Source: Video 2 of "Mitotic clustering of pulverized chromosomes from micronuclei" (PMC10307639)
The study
The authors induce micronuclei containing the Y chromosome in human DLD-1 cells and ask how such chromosomes, which can be damaged and fragmented, behave in mitosis. Doxycycline and auxin (DOX/IAA) inactivate the Y centromere so that the Y missegregates into micronuclei.

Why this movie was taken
To follow a micronuclear Y chromosome in living cells. dCas9–SunTag with one guide RNA against the DYZ1 repeats (about half of the Y) recruits sfGFP–scFv (green): bright spots mark the Y; unbound sfGFP, which carries a nuclear localization signal, gives a diffuse green background. H2B–mCherry (red) marks chromatin. Cells with labelled micronuclei were arrested in G2 with a CDK1 inhibitor, then released. Single two-colour panel, no printed clock or scale bar. The general live-imaging method is a ×60 objective, 11 z-sections 0.5 µm apart, maximum projection, one frame every 5 min; the interval is not stated for this file.

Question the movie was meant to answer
What happens to the labelled Y chromosome signal from a micronucleus as the cell divides, and where does it go in the daughter cells?

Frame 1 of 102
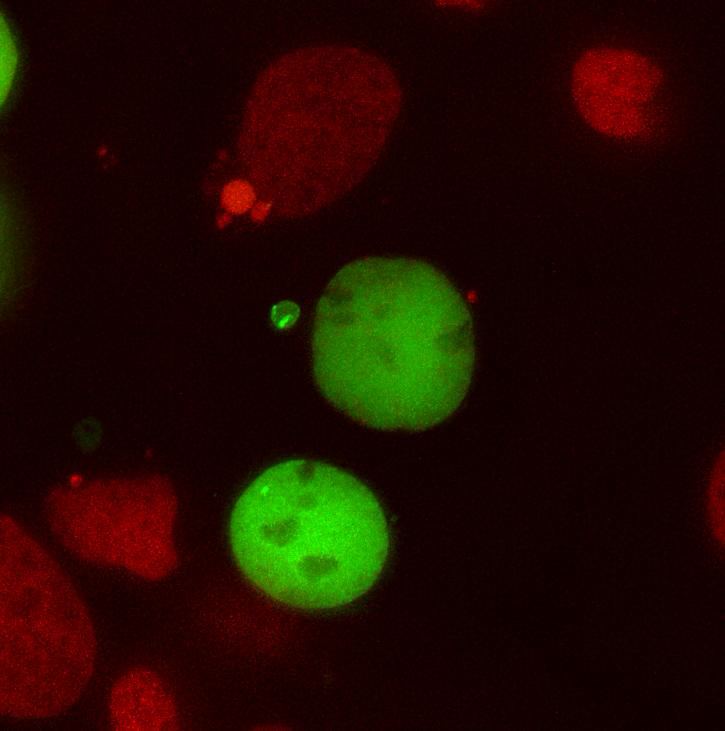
These DLD-1 cells are still in interphase, with their nuclear envelopes closed, which fits the G2 arrest or a very recent release from it. In the two central sfGFP-expressing cells, the NLS-tagged sfGFP is held inside smooth, rounded nuclei and leaves darker patches that are probably nucleoli; neither cell shows condensed chromosomes.

The cell in the middle carries the micronucleus of interest. Its small separate compartment holds intense DYZ1 foci, while its main nucleus shows no distinct spot, so its Y probably lies outside the main nucleus. The foci look like more than one patch, but this could be one folded, decondensed Y as easily as fragments. Weaker sfGFP fills the rest of the micronucleus, hinting at some import or retention, though envelope integrity cannot be judged from this alone. A tiny round H2B speck without sfGFP touches the far side of the main nucleus; it could be debris or a small leaky micronucleus. The cell below instead has a DYZ1 spot within its main nucleus, a useful comparison. Many neighbours show H2B–mCherry with little or no sfGFP, and some have round H2B bodies beside the nucleus that may be unlabelled micronuclei.

Normally a centromere builds a kinetochore that lets spindle microtubules pull sister chromatids apart. DOX/IAA disables this on the Y. Once CDK1 becomes active, envelope breakdown should release the micronuclear Y into the mitotic cytoplasm, and the experiment asks whether its DNA stays together or scatters, and which daughter inherits it.

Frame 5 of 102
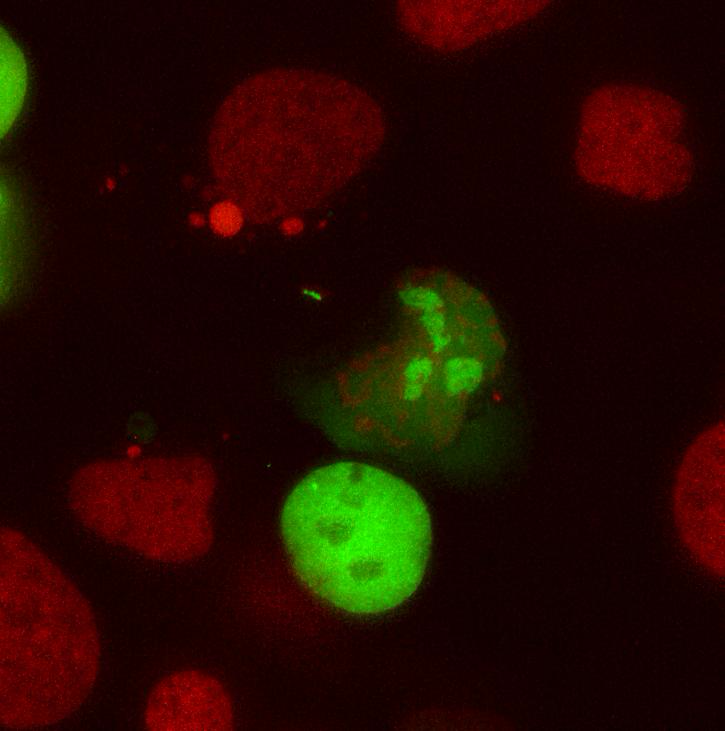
The middle cell has entered mitosis. CDK1 activity is probably dissolving its nucleoli, as the sfGFP-poor patches fade, while H2B turns grainy as chromatin condenses. The nucleus also dents on the side facing the micronucleus; in other cells, centrosomal microtubules and dynein indent the envelope this way before it ruptures. By the latest frame the envelope has opened: sfGFP has spilled into the cytoplasm and H2B marks separate condensed chromosomes. Large sfGFP patches remain among them. They are too broad for the Y and may be sfGFP held on nucleolar remnants or other material, but their identity is unclear.

The micronucleus lost its diffuse sfGFP in that same step, so its envelope probably opened too. Its DYZ1 foci now form one short, beaded rod, still away from the other chromosomes. The Y has therefore condensed without visibly scattering, though closely held fragments would look alike. The cell below keeps its nucleoli and stays in interphase.

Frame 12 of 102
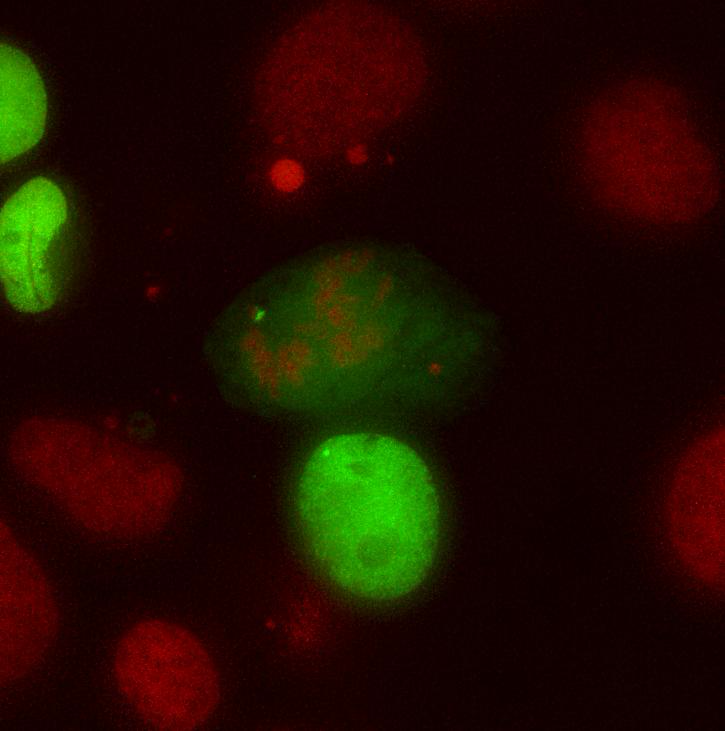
The middle cell is in prometaphase: its spindle is probably capturing chromosomes, but they have not formed a tight metaphase plate. The large sfGFP patches break up one frame after envelope breakdown into a finer coat on the chromosomes, strongest on the outer curve of the horseshoe, which fades by about frame 10 as sfGFP fills the cytoplasm. In human cells many nucleolar proteins and RNAs move onto the chromosome surface at this stage [PMC4032110], so the patches were probably sfGFP held on nucleolar material rather than Y DNA. The chromosomes first curve into a horseshoe open toward the Y, then gather into a broad band, and finally loosen into several clumps. This suggests unstable attachments or a disordered or tilted spindle, but spindle poles are not labelled. The cell edge meanwhile smooths as it rounds up.

The Y's beaded rod becomes two adjoining foci, then one compact spot that persists, slightly irregular. Further compaction, clustering of fragments, or rotation to an end-on view could all explain this. No DYZ1 signal visibly scatters. The gap to the main chromosomes narrows, yet the Y stays at their edge, as expected if it cannot build a kinetochore. A small DYZ1-negative H2B body also remains apart, on the opposite side of the cell. It was already beside the nucleus before envelope breakdown and stays small and round, so debris or a tiny micronucleus is likelier than a chromosome that failed to align.

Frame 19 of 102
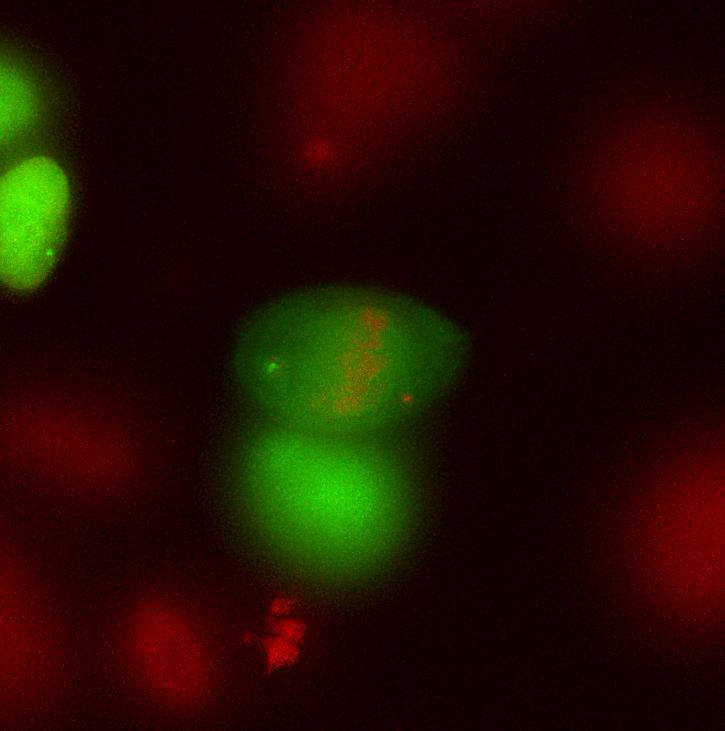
The middle cell has now built a metaphase plate. The clumps nearest the Y move in over the first few frames, and by frame 17 nearly all H2B lies in one ragged bar, while the cell shortens and rounds. The scattered clumps in my last note were therefore mostly late-congressing chromosomes, and their kinetochores have probably now gained workable attachments from both poles.

The Y does not join them. Its compact DYZ1 signal, with a little H2B beside it, stays well off the plate, and the gap widens mainly because its neighbours leave. This fits a chromosome without a working kinetochore. It drops out of view at frame 17 and returns when focus shifts higher, so it probably lies in the cell's upper part. No DYZ1 scatter is visible, though closely held fragments remain possible. The round DYZ1-negative body touches one end of the plate around frames 15–16, then sits beside it again with its shape unchanged, so it still does not behave like a condensed chromosome.

The lower cell's nucleoli and DYZ1 spot fade with that focus shift, not through mitotic entry.

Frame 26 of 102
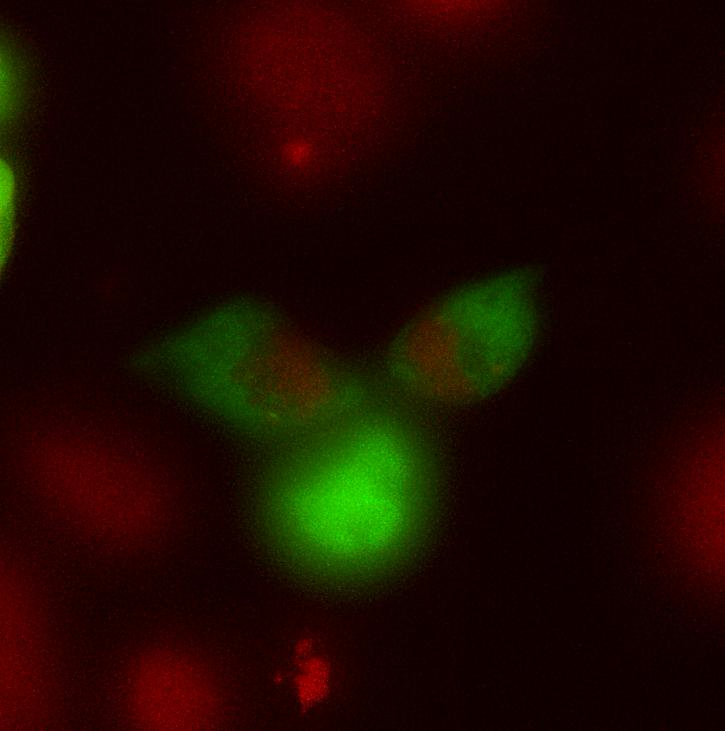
The middle cell goes through anaphase and divides, and its daughters are exiting mitosis. The plate persists through frame 21; at frame 22 the sister sets have parted inside one elongating cell, and by frame 23 two separate cells each hold a chromatin mass. APC/C activation therefore released the sisters despite the unaligned Y. H2B then broadens and dims as chromatin decondenses, and the daughters respread. sfGFP is still mostly cytoplasmic and excluded from chromatin, so its nuclear import has not visibly resumed.

All visible DYZ1 signal goes to one daughter, on the side where the Y sat during metaphase, as expected without bipolar attachment. The compact spot loosens into two foci at frames 21–22, just as the other sisters part, then shows as three or four neighbouring foci against or over that daughter's chromatin. Loss of cohesion between the Y's own sisters could explain two, both kept in one daughter; more favours clustered fragments, though an unfolding Y could also look beaded. The foci end faint at the nuclear edge, through decondensation, bleaching or focus, so incorporation is undecided. The round DYZ1-negative H2B body goes to the other daughter.

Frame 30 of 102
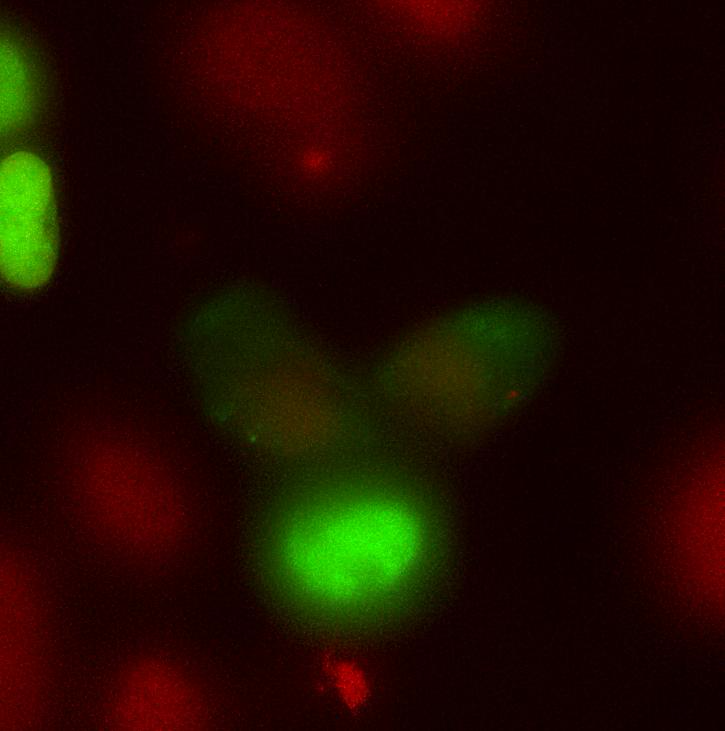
The two daughters are moving into early G1 and rebuilding their nuclei. H2B spreads into larger, fainter, smoother areas as chromatin decondenses, and the sfGFP-poor holes over the nuclei fill in while cytoplasmic sfGFP falls. This fits closed envelopes beginning to import the NLS-tagged sfGFP, but both nuclei are also drifting out of focus, and blur alone would weaken that contrast.

The daughter that received the Y shows a few faint foci beside its nucleus, then essentially one tiny, sharp spot that persists through the last three frames. It lies at or just outside the blurred nuclear border, so incorporation is not supported here, though not excluded. The spot is much smaller than the earlier Y signal. It may be one fragment or part of the Y, with the rest decondensed or out of plane, or even a non-chromosomal sfGFP aggregate.

In the other daughter, a small H2B body is sharp again well away from the nucleus, probably the same DYZ1-negative body left out of it. The lower cell remains in interphase.

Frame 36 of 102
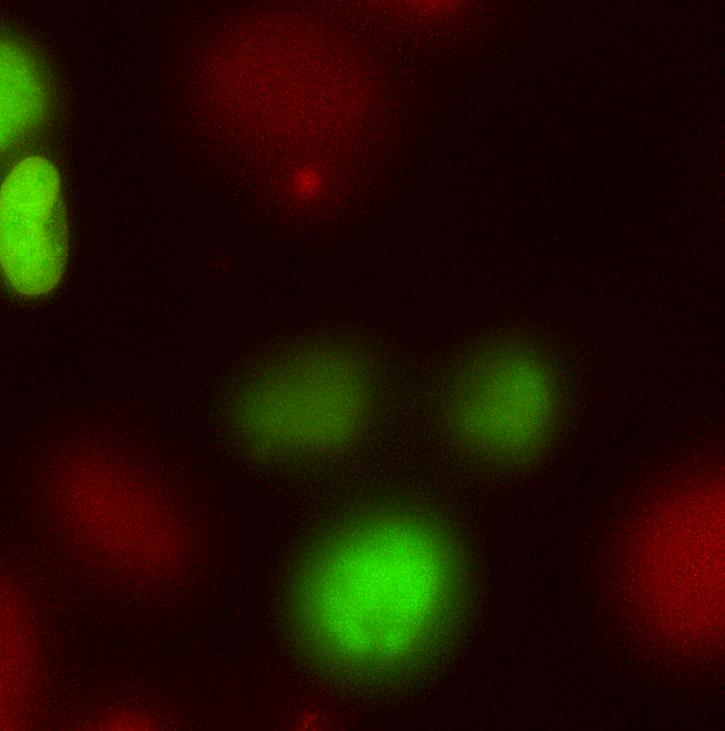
Both daughters are now importing NLS-tagged sfGFP into rebuilt nuclei. From about frame 33 the sfGFP concentrates over each H2B area while the surrounding cytoplasm darkens, reversing the mitotic pattern. Blur alone could not do this, so the import that was tentative in my last note is now well supported, and the main nuclear envelopes must be sealed well enough to hold the cargo. The daughter without visible Y signal brightens slightly earlier and stays a little brighter. Its sister, which received the Y, follows closely, so the lag may only reflect differences in depth or sfGFP content.

The tiny DYZ1-like spot fades over the first two frames and is then lost, as is the other daughter's small H2B body. Defocus and the rising nuclear sfGFP could hide both, so this shows neither incorporation nor loss of the Y. A faint sfGFP bulge at the edge of the Y-receiving daughter's nucleus, near where the spot was, could be a lobe or a micronucleus, but is too blurred to call. The lower cell remains in interphase.

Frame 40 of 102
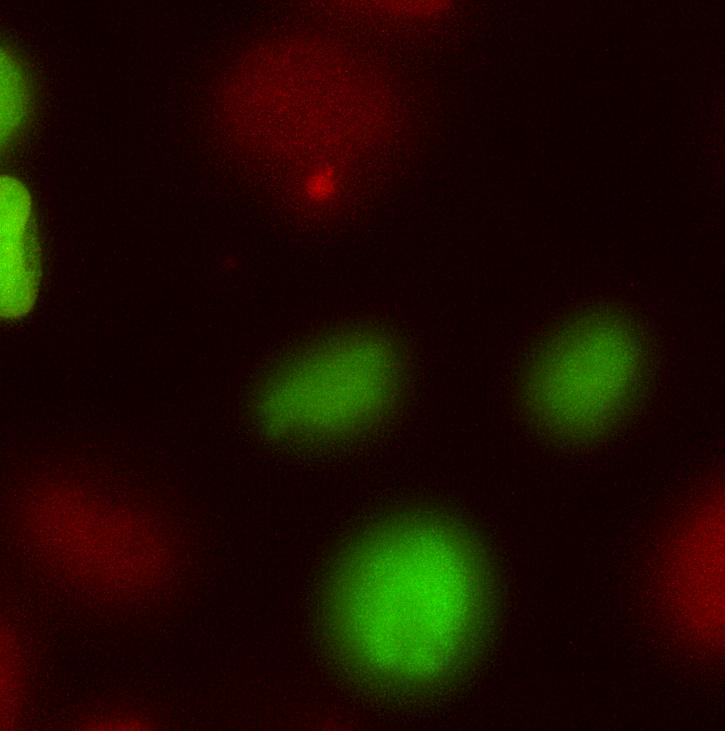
Both daughters keep importing NLS-tagged sfGFP in early G1. Their nuclei brighten steadily while the remaining cytoplasmic haze between them fades, so their envelopes are holding cargo. The Y-receiving daughter nearly catches up with its sister, which makes its earlier lag look like a small difference in timing or depth, not a lasting import defect. The two nuclei also move apart and become more elongated, probably as the daughters spread and migrate, although their cell edges and the bridge between them are not visible.

No distinct DYZ1 focus reappears in either daughter. Nuclear sfGFP is now a brighter background and both nuclei are blurred, so a decondensed or out-of-plane Y could be hidden, and its location stays unresolved. The bulge on the Y-receiving nucleus now looks like a small, notched end continuous with the nucleus. A nuclear lobe seems somewhat more likely, but a micronucleus pressed against it would look similar. The lower cell remains in interphase.

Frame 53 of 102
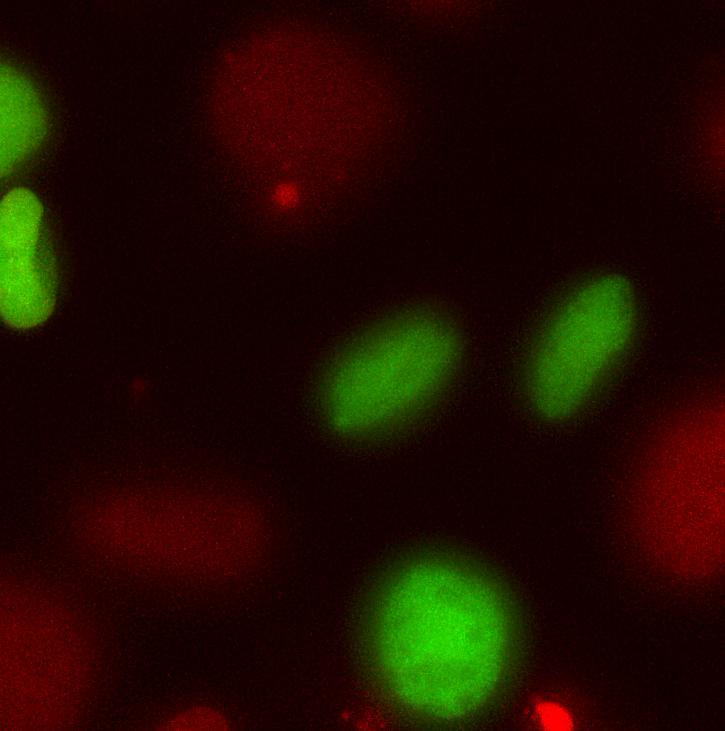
Both daughters remain in early interphase and keep NLS-tagged sfGFP inside their nuclei, so their main envelopes are holding. Their nuclei lengthen, most clearly in the daughter without visible Y signal. This probably reflects cell spreading and cytoskeletal tension, although clearer focus also sharpens their outlines. The sisters stop moving apart and, after about frame 47, draw closer again, so the separation in my last note was not sustained migration.

In the Y-receiving daughter, a small bright sfGFP point emerges at the notched end of the nucleus, first at frame 43, then recurring and clearest at frame 49. Its repeated position suggests DYZ1 DNA at the nuclear periphery, perhaps in a lobe or an abutting micronucleus; locally concentrated free sfGFP is an alternative. It is far smaller than the mitotic Y signal, so it does not account for the whole chromosome or prove incorporation. The sister shows no comparable focus. The lower cell's nucleoli reappear with focus; it is still in interphase.

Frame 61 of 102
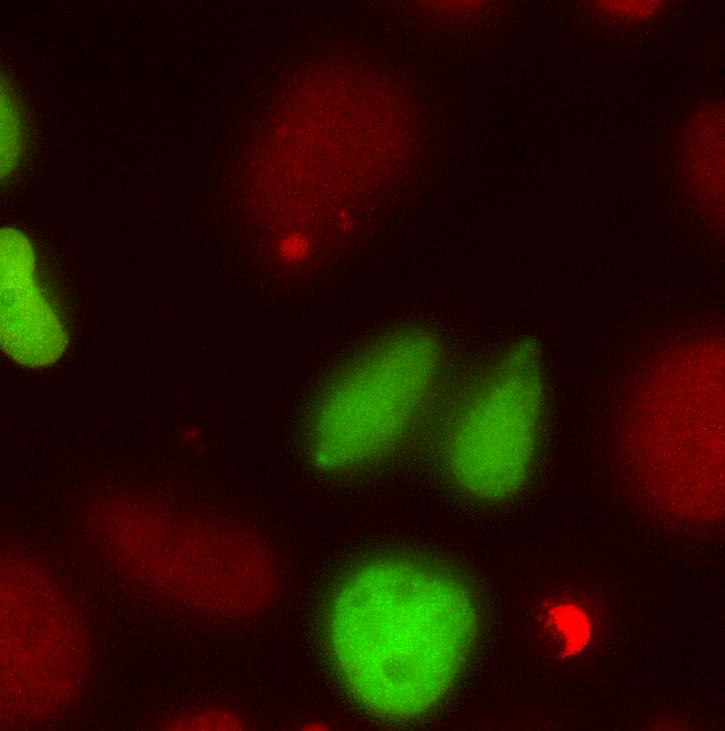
Both daughters stay in interphase, and forces on their nuclei are probably changing as they draw together. The sister without visible Y signal changes most: its rod-like nucleus widens at one end from about frame 57 and tapers to a narrow neck at the other. Cytoskeletal pulling or squeezing past a neighbour could do this, as could a flattened nucleus turning. NLS-tagged sfGFP stays concentrated inside, so there is no sign of major rupture; the faint haze between the sisters may be cytoplasmic sfGFP or overlapping blur.

In the Y-receiving daughter, the small point weakens, then is distinct again by frame 61 at the same nuclear tip. This strengthens the case for DYZ1 DNA held at the periphery, but not for incorporation or an intact Y. The lower cell's nucleoli sharpen without its earlier DYZ1 spot returning, so an unseen focus need not mean lost DNA. The intense H2B crescent nearby is probably condensed chromatin of a dying cell.

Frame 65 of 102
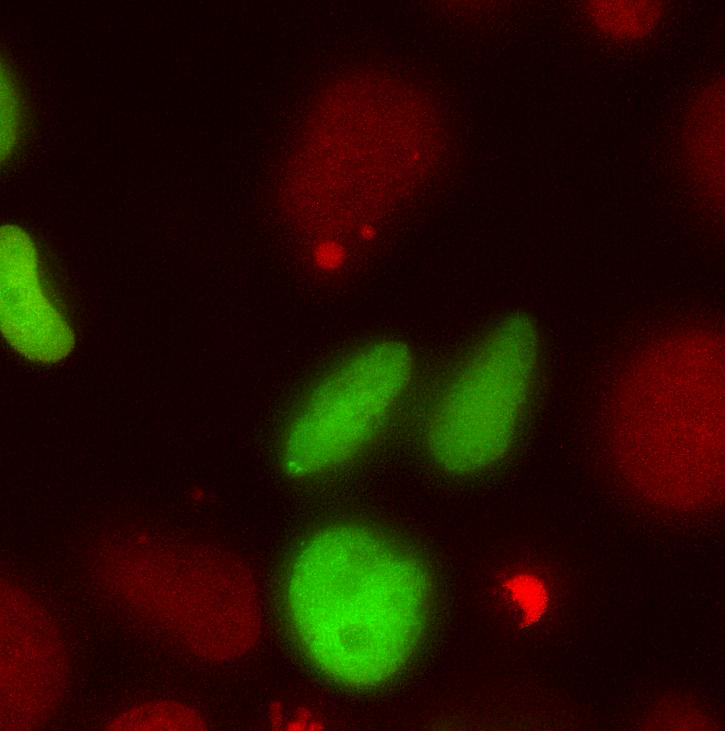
In the Y-receiving daughter, probable DYZ1 DNA now shows as a small cluster at the nuclear tip. The single point dims, sharpens at frame 63, blurs again, and by frame 65 resolves into at least two adjoining foci. Nuclear texture and edge sharpen at the same time, so better focus has probably revealed foci that were already there rather than the DNA separating now. Their grouping at one site strengthens the case for clustered Y DNA over a stray sfGFP aggregate, but clustered fragments and one unfolded chromosome would look alike. The foci seem continuous with the nuclear sfGFP, though an abutting micronucleus remains possible.

The sister still shows no focus, consistent with one-sided inheritance. Its narrow neck broadens into a smoother teardrop while sfGFP stays nuclear, so the earlier constriction was a passing shape change, from cell forces or nuclear tilt, without visible rupture. The lower cell remains in interphase.

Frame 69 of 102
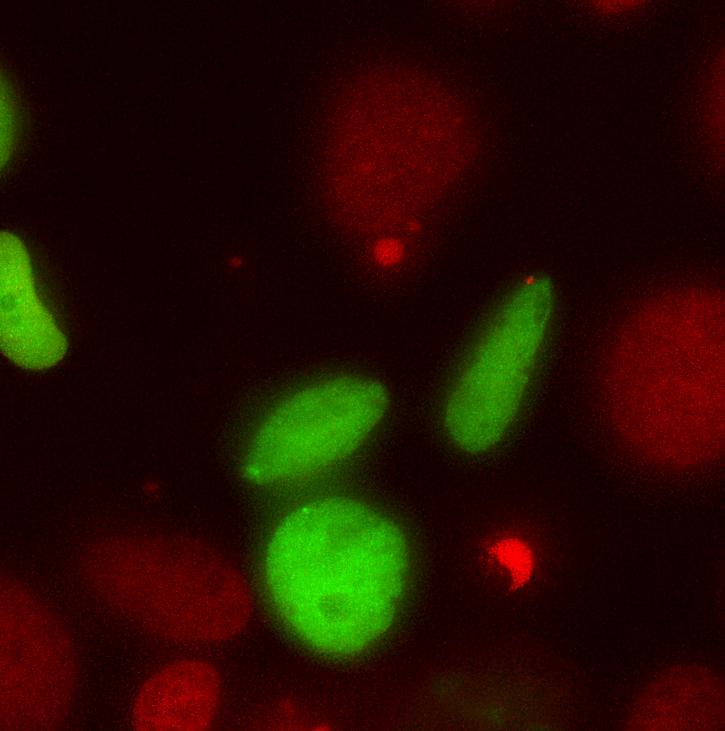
The Y-receiving daughter keeps its probable DYZ1 DNA clustered at one nuclear tip while the nucleus turns and shifts toward the lower cell. The foci travel with the tip, so they are probably anchored in the nucleus or in something tightly attached to it. They blur from two points toward one irregular patch, which looks more like focus or rotation than fusion.

The lower cell's DYZ1 signal returns at its nuclear edge: faint points at frames 65–66, then one sharp spot through frame 69. It was therefore probably hidden by depth. Because this main-nuclear spot is also tiny, small size alone is weaker evidence of a partial Y than I suggested earlier.

The sister slims and lengthens again with sfGFP retained. A tiny H2B body appears near its tip and lies against it by frame 69. It could be the DYZ1-negative micronucleus left after division, but similar specks elsewhere make debris possible.

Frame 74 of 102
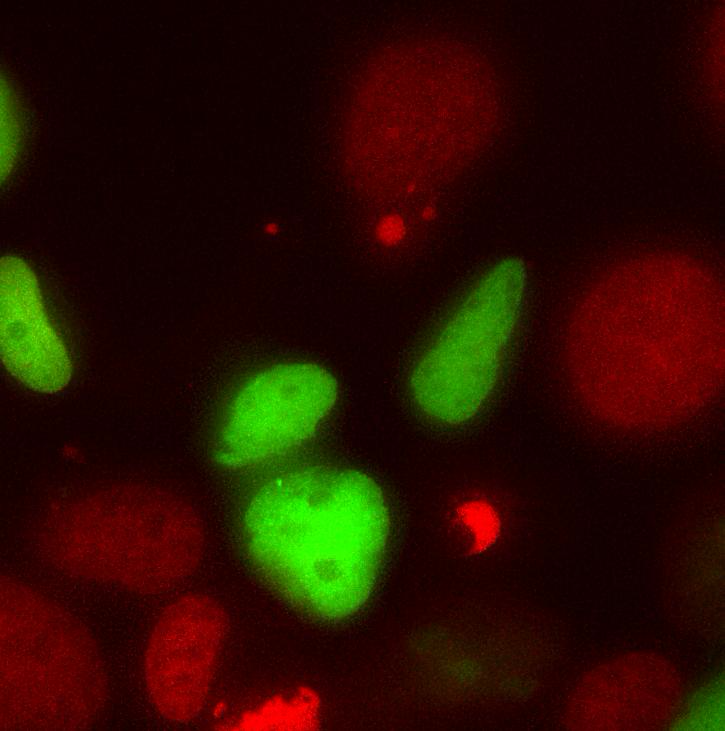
The Y-receiving daughter's nucleus shortens and thickens as it presses toward the lower cell, and a nucleolus-like dark patch becomes clear. Its DYZ1 cluster dims from frame 71, and by frame 74 the tip is a thin sfGFP-filled strip partly split from the nucleus by a dark cleft. That fits a narrow lobe or an abutting micronucleus holding the Y DNA, so full incorporation remains unproven. The dimming is probably a matter of depth: the lower cell's DYZ1 spot also vanishes at frames 71–72, then returns sharply.

The lower cell's nucleus changes from round to three-cornered, with more sfGFP signal at its centre, so it is probably thickening under cell forces. Early mitotic rounding is possible, but its nucleoli persist and sfGFP stays nuclear.

The sister broadens to a teardrop again. The H2B speck moves off its tip at frame 70 and is then mostly lost, which weakens my micronucleus suggestion. Below, a neighbour without visible sfGFP is in mitosis, with condensed H2B-marked chromosomes scattered around its main mass.

